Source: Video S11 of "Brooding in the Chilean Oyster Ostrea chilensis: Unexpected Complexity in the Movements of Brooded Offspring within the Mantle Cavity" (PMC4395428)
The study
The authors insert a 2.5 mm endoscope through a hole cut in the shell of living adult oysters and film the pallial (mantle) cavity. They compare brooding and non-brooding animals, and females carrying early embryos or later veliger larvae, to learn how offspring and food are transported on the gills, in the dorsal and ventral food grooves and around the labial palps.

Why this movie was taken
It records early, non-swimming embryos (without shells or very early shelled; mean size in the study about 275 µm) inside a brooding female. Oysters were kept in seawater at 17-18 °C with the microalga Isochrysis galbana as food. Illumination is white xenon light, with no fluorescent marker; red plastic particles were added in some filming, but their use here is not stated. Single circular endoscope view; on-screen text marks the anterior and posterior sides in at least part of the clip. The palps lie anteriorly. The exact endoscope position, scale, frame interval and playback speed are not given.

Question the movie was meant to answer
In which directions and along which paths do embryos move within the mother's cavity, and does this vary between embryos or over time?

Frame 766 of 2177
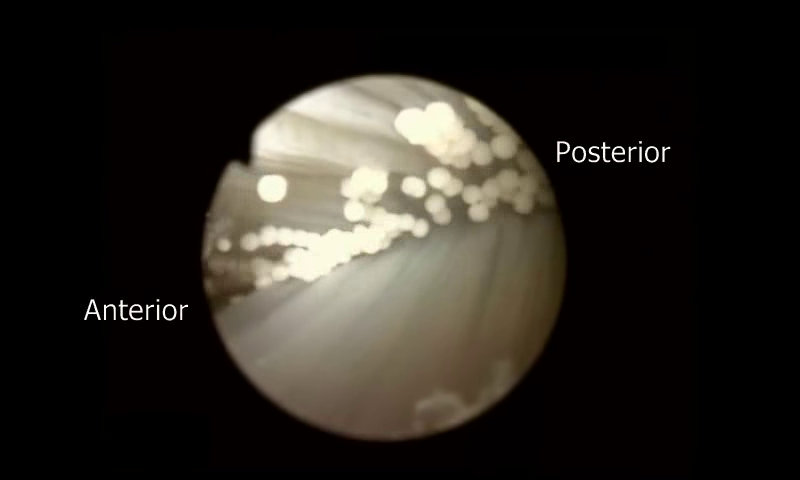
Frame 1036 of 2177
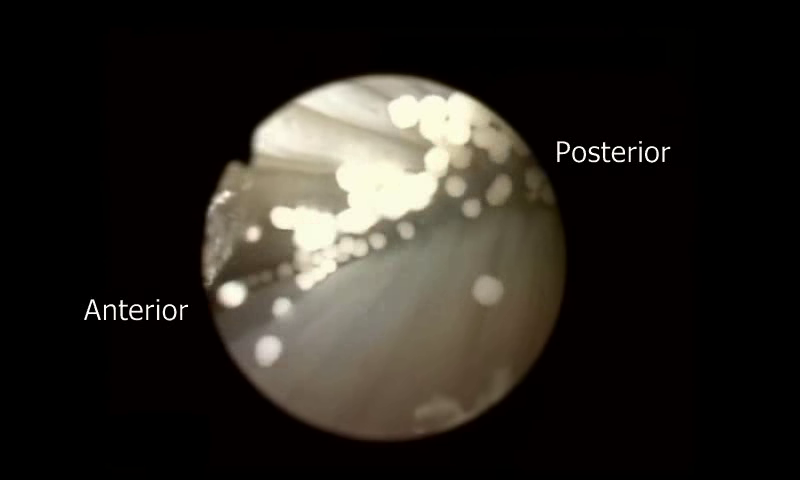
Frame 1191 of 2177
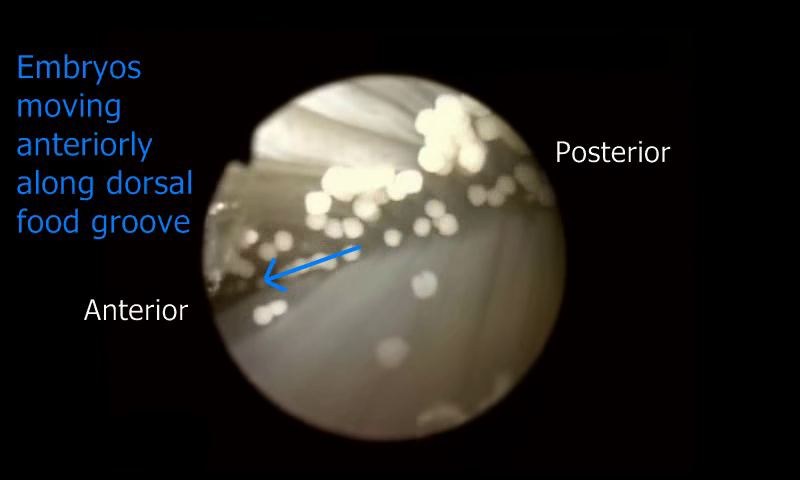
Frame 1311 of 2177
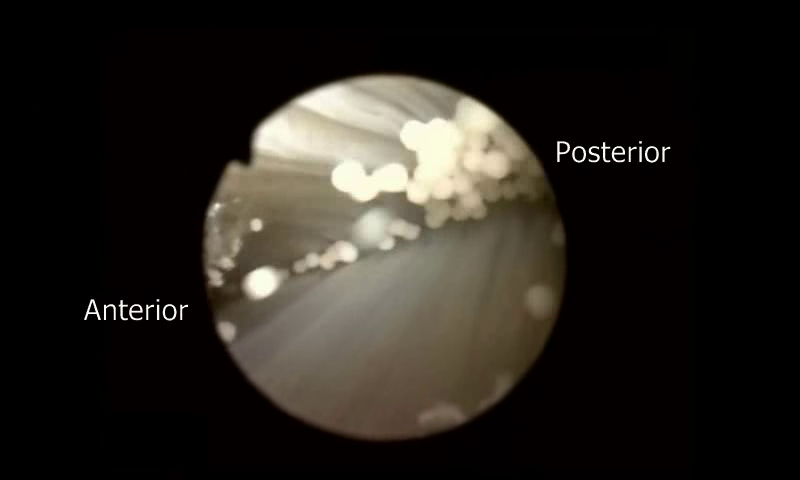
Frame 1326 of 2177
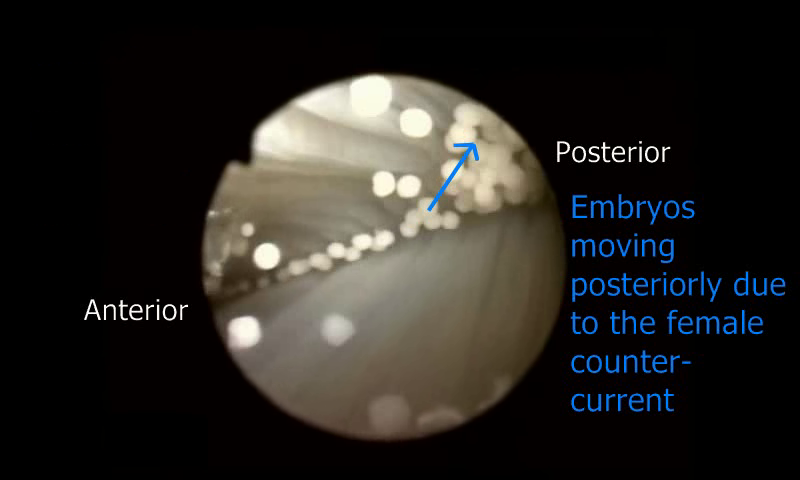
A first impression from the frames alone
Returning embryos gather repeatedly at the same two places over the plicae. Seen: a middle cluster occupies nearly the same place over the plicae at 746-933, 1057-1191, 1492-1678 and 2051-2176, although its embryos are swept off in between (1326, 1989). A second site farther posterior holds a clump at 746-1036 and later one or two large embryos at 1326-1554. The notes describe clumps coming and going but not this reuse of sites. Inference: crowding or mucus alone would let clumps form anywhere, whereas reuse points to a property of the mother's surface or flow, such as a plical crest, a stagnation point where currents meet, or a sticky mucus patch. Such sites would set where embryos are held before rejoining the groove.

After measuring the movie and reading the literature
Oyster embryos repeatedly pause over two gill areas
In one film of one brooding oyster, embryos drifting back over the gill tended to pile up in two broad areas, but both areas emptied and refilled completely only once, and nothing shows that the gill itself marks these spots.

What would decide the matter is missing: there is no second female in the same view, no moved endoscope, no flow measurement at the sites, and no test of sites chosen in one part of the film on another part. What follows describes one film of one brooding oyster.

Returning embryos do gather preferentially in two areas over the gill folds. The time-averaged picture has two maxima above the dorsal groove. I cut the film at the sweeps into six episodes. All 15 pairs of occupancy maps correlate (mean r 0.70), and in 9 of 15 the best match needs a shift of 2 px or less; in the other 6 it needs 6-12 px.

The first reader overstated how separate, fixed and often refilled these areas are. The posterior peak is present in 5 of 5 episodes after frame 621, but not in the earlier one, and it moves by one to one and a half embryos. The middle area has its own peak in only 3 of 5 episodes. The gap between them is filled 65% of the time, against 87% and 93% at the sites, a contrast inflated by drawing the boxes on the same map. A third anterior clump appears. The posterior area is nearly always occupied from 669 to 1941. At 1325 two embryos stay in the middle area and the next clump grows around them.

Both areas empty completely only once, near 1993-2009. Embryos then arrive in a file, slow, and park in both again. That single event is the best evidence against mere leftovers seeding the clumps.

The likeliest cause is a standing balance between groove transport forward and the upper stream backward, which are seen together. The movement is seen; that it stops the embryos is untested. The middle clump twice crept forward and stopped at a similar edge, which hints at a barrier, but after the full clearing the edge lay elsewhere. No mucus or landmark is visible at the empty places, and the folds moved less than an embryo width after 425, so sites belonging to the gill cannot be told from sites made by the endoscope.

None of five other clips shows the same sweep and refill. S2 and S4 show a long-lived pile on a lamella, probably in one animal.

The source paper reports the two-way traffic and a mini-cycle back to the middle of the lamella, and Fig 9 draws embryos grouped there; its text does not describe reuse of places. Figs 10 and 11 were not opened. This is a modest detail of a described circulation.

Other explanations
1. Seeding by leftover embryos or ordinary crowding: about 25%. For: two embryos stay at 1325 and the next clump builds around them; the gap fills 65% of the time; the middle peak wanders. Against: both areas refilled after complete clearing, but this is 1 event of 1.
2. Fixed feature of the gill (crest, kink or sticky mucus): about 10%. For: a posterior peak in 5 of 5 later episodes; 2 of 2 creeps stop at a similar edge. Against: no mucus or landmark seen at the empty sites; middle box peak in only 3 of 5 episodes; plicae shift only about 10-15 px after frame 425, less than an embryo, so gill-fixed and view-fixed sites cannot be separated.
3. Endoscope tip (wake or obstruction) or light and lens: about 15%. For: the endoscope view is never repositioned, and near embryos look large and saturate. Against a purely optical effect: embryos are seen to slow and stop. A physical wake of the tip is not excluded.
Splices do not explain it: near-identical frames are isolated and regular, as in frame-rate conversion.

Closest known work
PMC4395428 (opened), the source: same film; reports two-way motion and micro-circulation and draws embryos grouped on the lamella. Left as new: only the description that, in this one film, the pauses concentrate in two broad areas that were refilled once after a complete clearing. PMC5825078 (passages opened): endoscopy of particle transport on gills of two other bivalves; the passages read give velocities, with no embryos and no holding sites. The source's reference 16, an earlier endoscopic study of veligers in this species, is described there as finding cycling and accumulation at the palps; I did not read it, so it could contain something closer. Five searches found nothing closer in open PMC.

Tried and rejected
- First foreground mask picked up brightening of plicae and lamella; not used for numbers.
- Blob detection merges saturated clumps and marks static bright folds; not used for counts.
- First drift estimate (sub-pixel) failed in the plica window; template matching (r mostly 0.83-0.99 after frame 425) shows 10-15 px plica motion and is preferred. The plica mid-left and anterior debris windows tracked poorly and were ignored; the far-lamella window was only moderate.
- Occupancy maps of S2, S3, S4, S5 and S10 are blind where embryos never leave, and S3 is a montage; visual support only.
- Separating gill-fixed from view-fixed sites: plica motion is too small.
- My first draft said the posterior peak held within about one embryo; including v, it is one to one and a half embryos. It also listed a middle peak in every episode; only 3 of 5 fall inside the box. Both are corrected here.

